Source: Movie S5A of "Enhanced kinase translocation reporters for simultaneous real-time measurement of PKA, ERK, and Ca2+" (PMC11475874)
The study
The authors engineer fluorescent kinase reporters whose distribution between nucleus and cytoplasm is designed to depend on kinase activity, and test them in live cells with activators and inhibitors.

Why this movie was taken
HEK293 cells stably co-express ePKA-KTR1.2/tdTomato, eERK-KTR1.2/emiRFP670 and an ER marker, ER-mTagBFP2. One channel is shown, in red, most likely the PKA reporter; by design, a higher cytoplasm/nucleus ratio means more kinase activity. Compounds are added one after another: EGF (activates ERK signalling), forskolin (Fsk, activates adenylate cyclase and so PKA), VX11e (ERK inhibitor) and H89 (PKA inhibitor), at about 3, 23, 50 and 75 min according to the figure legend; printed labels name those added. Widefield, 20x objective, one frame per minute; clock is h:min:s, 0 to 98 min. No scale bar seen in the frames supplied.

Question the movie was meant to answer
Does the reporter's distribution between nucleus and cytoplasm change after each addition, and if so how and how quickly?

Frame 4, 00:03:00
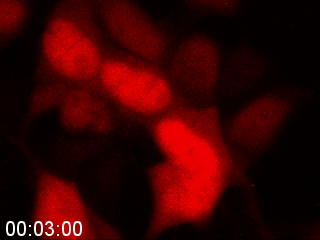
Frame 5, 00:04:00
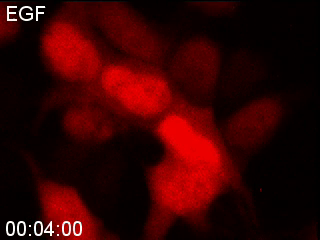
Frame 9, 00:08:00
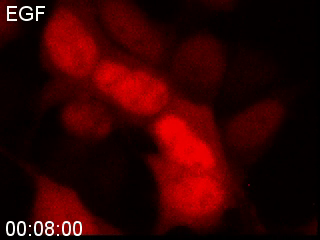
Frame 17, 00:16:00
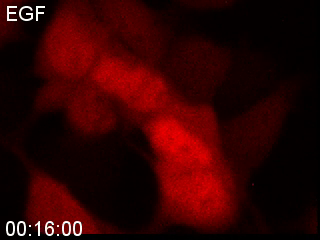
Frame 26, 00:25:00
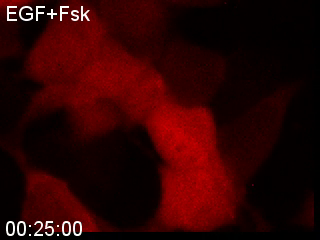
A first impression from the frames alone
EGF alone is followed by late, graded, partial export of the PKA reporter. Seen: before any forskolin, nuclei lose contrast from about 6 to 9 min and nearly level off by about 20 min. The upper-left cell loses most and the brightest cell least. The upper-left cytoplasm brightens as its nucleus dims, which bleaching cannot produce. By the earlier notes, the ERK reporter leaves the same nuclei sooner and further. Inference: EGF may raise cAMP/PKA after a delay, active ERK or a downstream kinase may phosphorylate this reporter weakly, or the fluid disturbance may release a factor such as ATP that raises cAMP. Spreading is visible over the same interval and could cause part of the contrast loss. The levelling short of an even spread in the brighter cells suggests a partial new balance rather than a slow drift.

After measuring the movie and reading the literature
EGF slowly shifts PKA reporter out of nuclei
After EGF alone, a reporter meant for the kinase PKA slowly and partly leaves the nucleus, clearly in two of the four cells measured here, a mild cross-effect that the paper itself describes and plots as an average.

This movie cannot by itself show why the PKA reporter moves: it has no vehicle arm, no inhibitor before EGF, no phosphosite-dead reporter, and the ER channel needed to correct for cell shape is not supplied. What it can show is whether the reporter moves, and it does so clearly in two of four measured cells.

In the upper-left cell the cytoplasm/nucleus ratio rises from 0.25 to 0.78 before forskolin, against a baseline scatter of 0.015, and its cytoplasm gains 85% while the whole field dims by 16%. Bleaching cannot do that. A dim cell on the right rises from 0.39 to 0.91. The central cell cannot be measured cleanly, and the brightest cell hardly changes until about 20 min. Five of seven nuclei dim by more than the field.

Some results go against the first reading. ERK-channel leakage, at most about 9% in display units, leaves both rises in place but removes the dim cell's cytoplasmic brightening, so a corrected gain in cytoplasm is shown in one cell of four. The brightest nucleus sits at the display ceiling early on, so its resistance is partly display. One dim nucleus barely changes. The response slows but does not level off. Spreading may therefore contribute. The same regions register the large forskolin response, except a second patch in the upper-left cell, which I count as weak support.

Movie media-7 shows the ERK reporter in the same field. It goes further in the cells measured, and is clearly ahead in one of the two where timing can be compared.

The authors report all this as an average. Their text describes a shallow rise of the PKA reporter after EGF, citing movie S5A, and Fig. 4D plots it from about 0.43 to 0.65. Fig. 3C shows a smaller rise in cells carrying only the PKA reporter, and Fig. 4J a slight, late one. Buffer and ATP are flat, which argues against fluid disturbance and ATP release, though not against EGF-driven spreading. The journal version says VX11e reverses the rise and that ERK activation induces PKA activity; in Fig. 3C the reversal looks small. An earlier HeLa study with FRET sensors also found EGF activating both kinases.

Mechanism is untested. ERK raising PKA activity, and a kinase downstream of ERK such as RSK acting on the reporter's KRRASL site, predict the same traces. PMA moves the reporter too, and H89 blocks it, but H89 does not separate the two.

Verdict: a mild response the authors already describe and plot. The cell-to-cell spread is unplotted, but two contrasting cells, one display-compressed, cannot support a new claim.

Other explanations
Spreading or focus change: visible here, and in 3 of 4 cells I cannot show a bleed-corrected cytoplasmic gain, so it may contribute substantially; against it as sole cause are A and the flat buffer trace in 4E (which does not control for EGF-driven spreading). About 15% as the main cause. 
Bleaching: cannot raise A's cytoplasm while the field falls 16%, and does not by itself change a ratio. Excluded as sole cause in A. 
ERK-channel bleed-through: at most about 9% in display units; it removes D's apparent cytoplasmic brightening and cuts its fold from 2.2 to 1.5, but not the rise itself. Under 5% as main cause. 
Fluid disturbance or released ATP: buffer and 10 uM ATP give flat traces. Under 5%. 
Competition between the two reporters: a smaller rise occurs in the PKA-reporter-only line (3C), so not required. 
Display compression: part of cell C's apparent resistance.

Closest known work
Nearest: PMC11475874 (source, opened), same effect and same experiment, plotted as a mean. 
PMC11871455 (JBC 2025 version, passages opened): 'slight and slow translocation' after EGF, reversed by VX11e; larger amplitude in the double-reporter experiment; abstract says activation of ERK induces PKA activity. 
PMC5247693 (opened at EGF passages): FRET-FLIM in HeLa, EGF activates PKA and ERK, forskolin then reverses ERK and reinforces PKA; different cell and sensors. 
PMC6391403 (abstract only, not opened): H89 can affect other kinases. 
Left as new: nothing established; only unplotted cell-to-cell spread.

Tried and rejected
Bleed-through as the cause: bounded and subtracted, rise remains in A and D, though D's cytoplasmic gain vanishes. Bleaching: rejected in A. Rescuing cell B with nine other cytoplasm patches: failed. Expression-dependent response: not claimed, for clipping and because nucleus G goes against it. General lag behind ERK: clear in A only. Levelling by 20 min: not confirmed. Literature on RSK acting on a PKA translocation reporter: none found in three searches, weak evidence. Volume correction: impossible without the ER channel.

